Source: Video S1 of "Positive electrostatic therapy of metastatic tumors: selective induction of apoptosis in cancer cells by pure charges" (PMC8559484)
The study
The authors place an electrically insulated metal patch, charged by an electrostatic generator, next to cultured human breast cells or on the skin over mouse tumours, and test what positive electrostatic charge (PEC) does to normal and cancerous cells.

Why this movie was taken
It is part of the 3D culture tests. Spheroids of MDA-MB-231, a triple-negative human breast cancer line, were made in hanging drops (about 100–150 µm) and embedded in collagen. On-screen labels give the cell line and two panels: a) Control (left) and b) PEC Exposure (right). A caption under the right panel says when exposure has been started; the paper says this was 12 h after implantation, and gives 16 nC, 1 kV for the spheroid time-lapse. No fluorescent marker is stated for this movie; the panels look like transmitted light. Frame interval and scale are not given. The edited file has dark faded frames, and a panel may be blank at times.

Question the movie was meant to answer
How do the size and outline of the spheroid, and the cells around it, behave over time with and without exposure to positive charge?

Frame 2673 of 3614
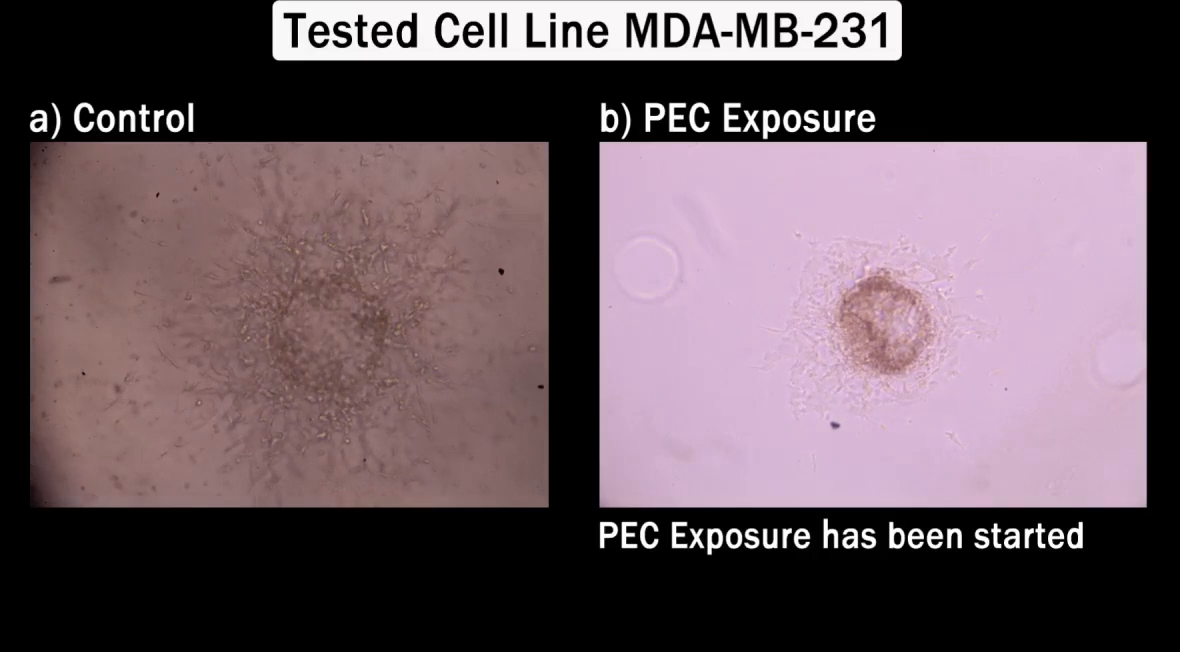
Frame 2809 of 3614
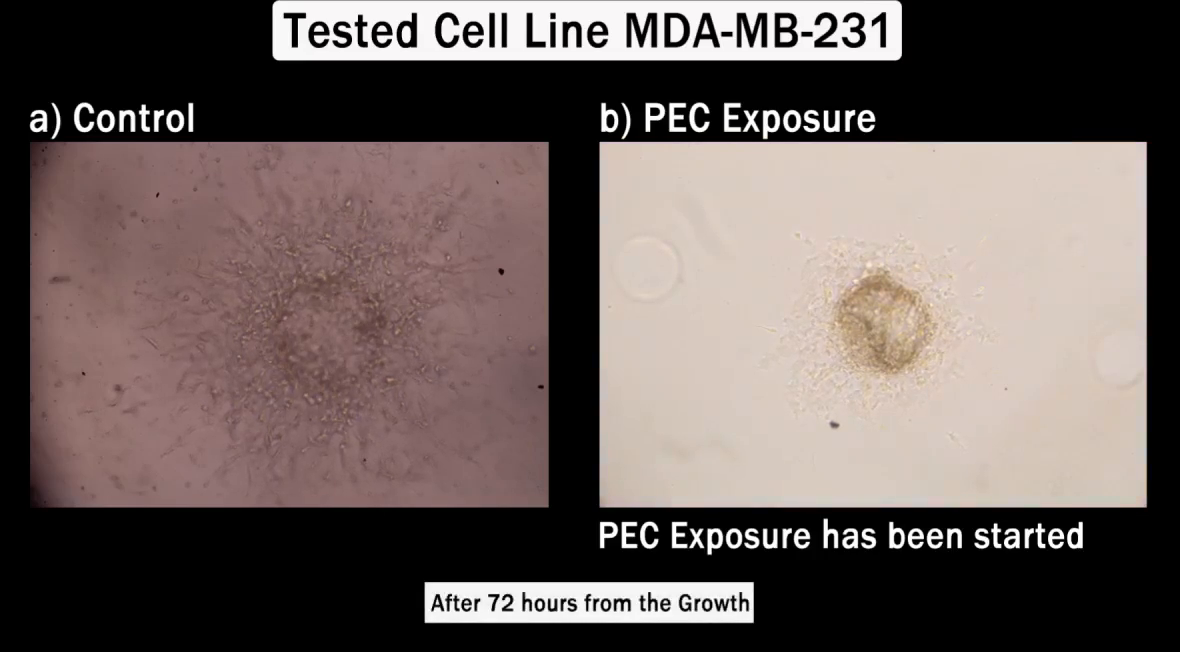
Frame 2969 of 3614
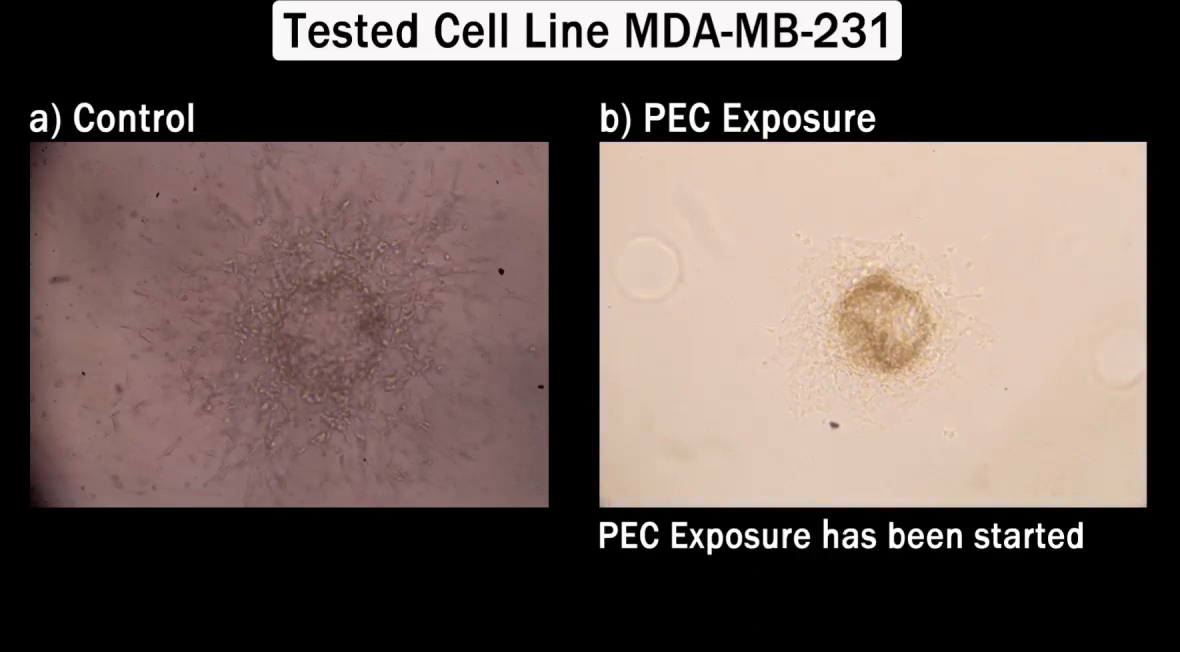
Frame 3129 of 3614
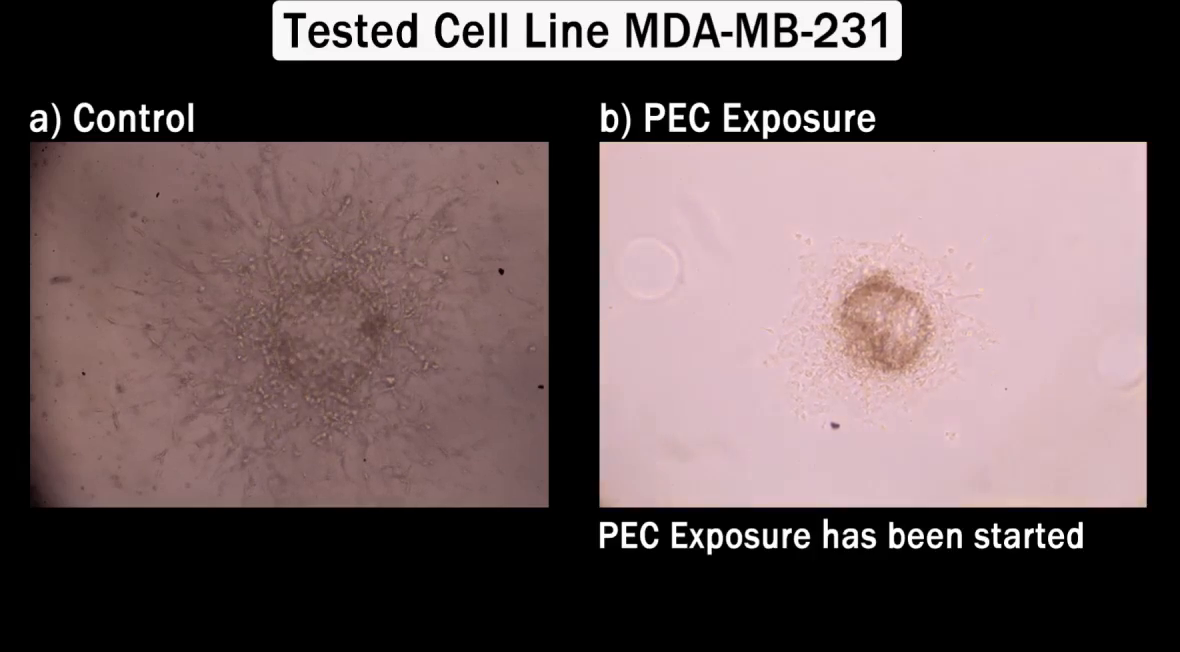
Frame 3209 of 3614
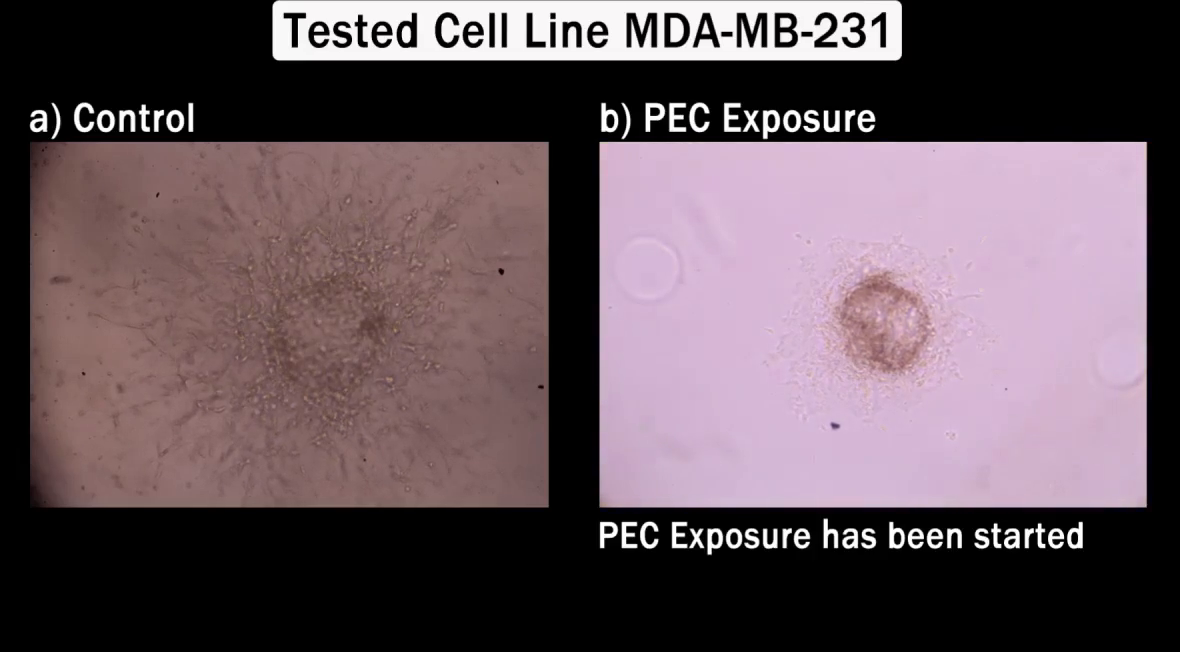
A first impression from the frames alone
Exposed cells invade normally for more than a day, then round up and almost stop, while control cells keep moving. In the frames, the PEC halo spreads and thickens until about frame 2220. Spindle-shaped outlying cells then shorten one after another. From about frame 2809 the halo bodies hold their positions while control strands keep changing. Compact shape and immobility last for hundreds of frames, which argues against mitotic rounding. Inference: a delayed loss of adhesion, actin failure or death fits better than an immediate block of invasion. If the labels are evenly spaced, the turn comes roughly one and a half days after the caption, so a slowly accumulating effect should be considered, such as changed gene expression, damage or medium chemistry. One spheroid pair, already unequal before exposure, cannot assign this to charge.

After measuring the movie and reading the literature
Charged tumour cells spread first, then stall
In the one exposed breast-cancer spheroid filmed, cells kept crawling out after the charge was switched on, then gradually slowed, and three of six followed outlying cells became compact, most probably because the culture was dying, as the paper's own dead-cell stain at the end suggests.

What cannot be tested comes first. There is one exposed and one control MDA-MB-231 spheroid, no sham patch, no death marker during the movie, no z-stack and no replicate, so cause and mechanism are open.

After the caption the exposed spheroid keeps invading. Its edge moves from about 66 px at frame 900 to 84 px at 1800, then flattens by about 1950, earlier than the first reader thought. Movement at the front fades gradually: patches shifting by 2 px or more over 84 frames fall from 0.45 at frame 2100 to 0.20 at 2700 and 0.08 at 3300, while the control's outer fringe goes only from 0.54 to 0.42. That supports a difference, but the inner control ring slows as well (0.64 to 0.25), and so does exposed MCF-7 inside its spreading sheet (0.72 to 0.11). Slowing alone is not a signature of exposure.

Rounding is real but not general. Of six outlying cells followed by eye, three turn from spindles into lasting compact bodies, one shortens, and two do not round; a seventh, multi-cell window ends as round bodies. Elongated outliers fall from 10 of 14 to 2 of 8, while the control does not fall (15 of 73 to 25 of 65, debris included). A texture-orientation test of the whole halo found no loss of elongation. The dramatic field of round bodies appears at frames 3305-3403 during a contrast shift and should not be timed as biology. One cell appears to stop advancing by about 2490 and to round by 2906, but its segmented aspect ratio does not confirm that order.

The best reading is a dying spheroid. Figure 2A shows apparently the same spheroid with weak acridine orange and strong propidium iodide out to the halo outline, and Figure 2B about 95% dead. This fits the reader's 'death' option better than actin or adhesion failure alone.

The paper already reports reduced expansion and death, and its area curve rises before flattening near 27-28 h, although its text says area was suppressed entirely. Rounding of halo cells is not described. The delay is uncertain by about twofold, because movie labels (24, 48, 72 h) and paper (12 h start, 36 h course) disagree.

Exposed MCF-7 spreads without a compact halo, which argues against a generally toxic set-up but not against one failing dish. Searches found no independent report of this charge effect. Little is left that is new.

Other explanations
(1) Culture failure in the exposed dish (evaporation, pH, heat, toxicity or light). For: brighter panel, different optics, no sham-patch movie. Against: exposed MCF-7 looks healthy; the paper states 10 repeats. About 40% as cause of the death; it shares the dying outcome with the best explanation.
(2) Focus/contrast change mimicking rounding. For: sudden change at 3305-3403, coherence test negative. Against: 2 of the 3 rounding cells are compact by 2906, before that shift, and stay so; however colour was also shifting from ~2750, so only the ~2605 case is clear of both. About 15% as the main explanation.
(3) Actin contraction or adhesion loss without death. For: contracted actin in exposed 2D cells. Against: endpoint PI. About 10%.
(4) Ordinary slowing with time or crowding. For: inner control and MCF-7 slow. Against: control outer fringe falls only 0.55 to 0.42. About 10% alone for the slowing; does not explain compact cells.
(5) Mitotic rounding: unlikely, 3 of 3 rounding cells stay compact for hundreds of frames. Under 2%.

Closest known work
Nearest, opened: PMC8559484 (source), apparently the same spheroid; growth-then-plateau plotted and endpoint death stained. What is left as new is small: 3 of 6 outliers compacting, and slowing measured as gradual, in one spheroid.
PMC10616960 (opened in part): same group's human pilot; cites apoptosis and loss of tissue attachment; no spheroid time-lapse found by keyword.
PMC10871089 (opened, passages): dragmacidin D induces apoptosis in MDA-MB-231 spheroids within 24 h; chemical agent, no halo rounding time course in passages read.
Not opened, abstracts only: PMC5809808 (citral, spheroid apoptosis), PMC6853323 (round, non-invasive MDA-MB-231 in soft collagen), PMC4673294 (static colon spheroids in collagen).

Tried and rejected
Frame differences: dominated by colour shifts and spikes about every 300 frames in both panels. Annulus correlation at lag 140: no clear PEC arrest (halo 0.65 at 2100, 0.70 at 2900, 0.63 at 3300), probably contrast-contaminated. Texture-area radius: control saturates and PEC dips and rises with exposure. First lone-cell segmentation lost the tail or merged neighbours. Displacement script that returned nothing. Structure-tensor coherence did not support halo-wide rounding. MCF-7 rings lie inside the sheet, not at its front. Seven control windows were crowded or empty, giving no clean single-cell control count.

